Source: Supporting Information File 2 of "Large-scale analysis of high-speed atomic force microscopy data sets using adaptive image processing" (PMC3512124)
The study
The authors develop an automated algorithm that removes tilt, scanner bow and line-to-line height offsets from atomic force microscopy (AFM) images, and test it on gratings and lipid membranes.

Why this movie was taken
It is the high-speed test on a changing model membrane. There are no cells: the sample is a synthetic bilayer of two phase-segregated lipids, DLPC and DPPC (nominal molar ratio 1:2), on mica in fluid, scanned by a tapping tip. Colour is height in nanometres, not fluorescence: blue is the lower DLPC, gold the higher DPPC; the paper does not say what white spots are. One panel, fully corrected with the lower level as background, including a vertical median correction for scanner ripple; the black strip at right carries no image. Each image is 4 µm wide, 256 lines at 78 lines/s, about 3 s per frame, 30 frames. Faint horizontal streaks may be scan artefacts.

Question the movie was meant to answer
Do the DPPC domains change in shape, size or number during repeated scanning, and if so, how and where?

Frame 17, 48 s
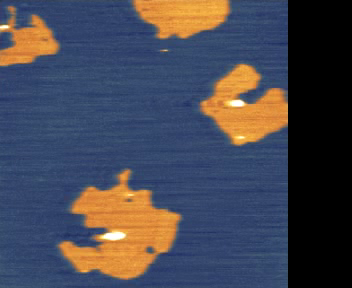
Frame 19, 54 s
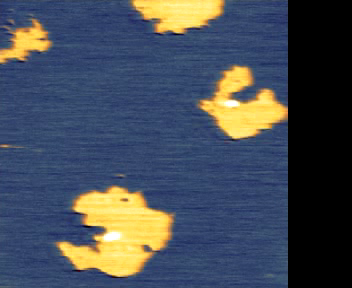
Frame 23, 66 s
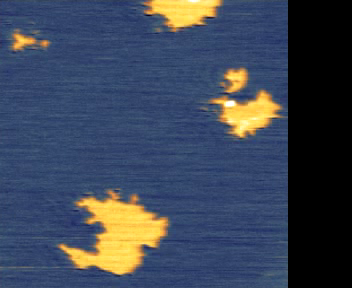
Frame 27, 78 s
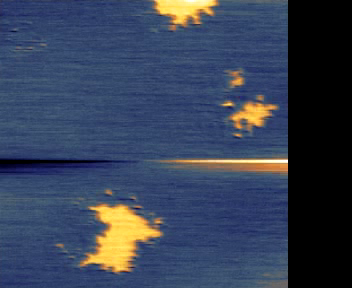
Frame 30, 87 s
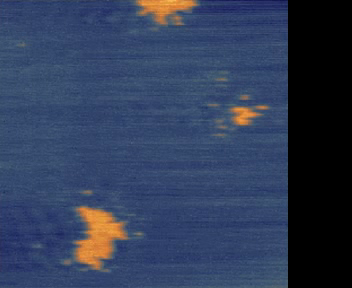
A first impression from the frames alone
Retreating gel edges develop outward teeth and leave rows of specks. Seen: the top domain's edge becomes a comb of narrow teeth from about 75 s, and specks line the former edge of the lowest domain. Inference: simple scraping would tend to cut along scan lines, whereas teeth pointing in several directions suggest uneven strength inside the gel. Lipid may be lost first along grain boundaries or packing defects, or the gel may be pinned at mica contacts. The teeth could therefore be revealing hidden domain structure. Selective melting or DLPC invasion along defects are alternatives.

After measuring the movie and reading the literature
Shrinking lipid patches leave teeth and fixed islands
As solid lipid patches shrink under a fast scanning tip, their edges break into teeth and a few tiny islands that stay in place for seconds, and in three of four patches the loss mostly follows time since the tip's last visit, which looks more like uneven melting than scraping.

The tests that would settle the cause, rotated scan angles, a paused scan and a temperature record, do not exist here. What follows is what one movie can show.

Between 54 and 87 s the DPPC-rich domains shrink unevenly. Teeth appear on 3 of 3 larger domains, and rows of specks on 2 of 3. The top edge goes from smooth (solidity 0.93-0.94) to toothed (0.79 by frame 28). Specks are absent from the lowest domain in 23 of 23 earlier frames and number 1 to 5 in the seven that follow. Top-edge serrations recur in the next scan, with correlations of 0.95-1.00 in the best pairs, though weaker elsewhere. Seven of eight specks followed back were once part of a domain; one kept its place and size for 15 s, others faded.

Even erosion of the earlier outline explains much of the early shape, but gives one or two pieces where five or six are seen on the lowest and inlet domains. It does not fail everywhere: the real main pieces there are more compact than predicted. Some local resistance is likely.

The claim that teeth point in several directions is weakened. They favour the fast-scan axis (80%, 62% and 42% within 30 degrees) well beyond the facing of the edges (29%, 25%, 15%). Simulated smear along that axis reproduces 52-67% and the specks' elongation. Direction is thus not evidence for hidden structure, and some scan action remains possible.

Against scraping as the main cause, loss alternates between intervals: in the expected order 9 of 9 times for the top domain, 5 of 5 for top-left and 7 of 9 for the lowest, in opposite phase. The inference is that the tip scans up and down in turn, so the top waits briefly, then long. Early drift supports this, and a bright particle shows the required phase flip near frame 18, from two late intervals. Each interval holds equal passes, so loss mostly follows time, as melting would. But correlation with waiting time is only 0.19 for the lowest and 0.27 for the inlet domain, and a per-pass share remains.

What makes spots resistant, grains, mica contacts, leaflet mismatch or debris, is untested. The paper prints these frames in Figure 7 and S1 and blames tip heating, without describing edge shape. The nearest opened study reports irregular DPPC/DLPC domains shrinking with temperature in vesicles; grain-boundary melting on supports was published in 2005, known here by title only. This is a new case of a known kind.

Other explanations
1. Tip scraping, alone or assisting (about 15% as main cause). For: tooth bias along fast axis beyond edge facing, erosion begins when the imaging state changes at 18-19, nonzero per-pass intercept. Against: timing order 9/9, 5/5 and 7/9; top-left edges facing up, down, left and right all lose in the same intervals (1.05/0.69/0.86/0.46 against 2.44/1.89/1.65/2.03 px per edge px). A slow-direction effect is not favoured but the lowest domain's pooled facing values show little difference (1.27 against 1.10).
2. Feedback smear or processing artefact (about 5% for the whole finding; likely for tooth direction and speck elongation). For: blur simulation, dark lower rims from frame 19. Against: serrations recur, specks keep position, no specks in 23 earlier frames.
3. Uniform recession of a bumpy edge (about 10% alone). For: reproduces top shape at frame 25 (solidity 0.87 v 0.864, IoU 0.82-0.85). Against: late comb and island numbers.
4. What the resistant spots are: mica pinning, leaflet mismatch, contaminant or nanoparticle, grains or grain boundaries. Not separable in one height channel; bright debris on two domains keeps contaminants live.
5. Tip-induced heating as the driver: the paper's own attribution, compatible with the explanation, no temperature given.

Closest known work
NEAREST OPENED: PMC10051979 (opened in part): dDPPC/DLPC mixture with solidus-liquidus coexistence, irregular domains with dendrite-like features, domain size falling with temperature. Same lipid pair (deuterated DPPC) and shrinkage with heat; differs: vesicles seen by scattering, no edge retreat. The source PMC3512124 (opened) has the images and the heating claim, without edge analysis. Left as new: persistence of teeth and islands, and loss timing, in this one movie.
NEAREST BY TITLE, NOT OPENED: Keller et al. 2005 Phys Rev Lett, 'Decoupled phase transitions and grain-boundary melting in supported phospholipid bilayers', seen only in the reference list of PMC10178265 (opened in part). Uneven melting of supported gel is thus already known in kind; details not checked.
PMC8467407 (opened in part): review, nothing on toothed fronts in passages read. PMC5449048 (opened in part): substrate effects on domains, different system.

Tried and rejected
First drift fit failed its sanity check, discarded; corrected fit passed. Bright-particle tracking failed for the inlet particle (jumps of 31 px between two bright objects) and was used only for the lowest particle. Inlet frame 27 is contaminated by a glitch and excluded from the regression. Tooth spacing: too few teeth. Boundary-gradient anisotropy showed no clear rise in fine horizontal structure, which does not agree with the tooth bias. Slow-direction pushing tested by edge facing. Uniform-erosion null mixed. Blur simulation shows direction is not a safe clue to structure. One paper id guess was unavailable. Ten searches, open papers only.

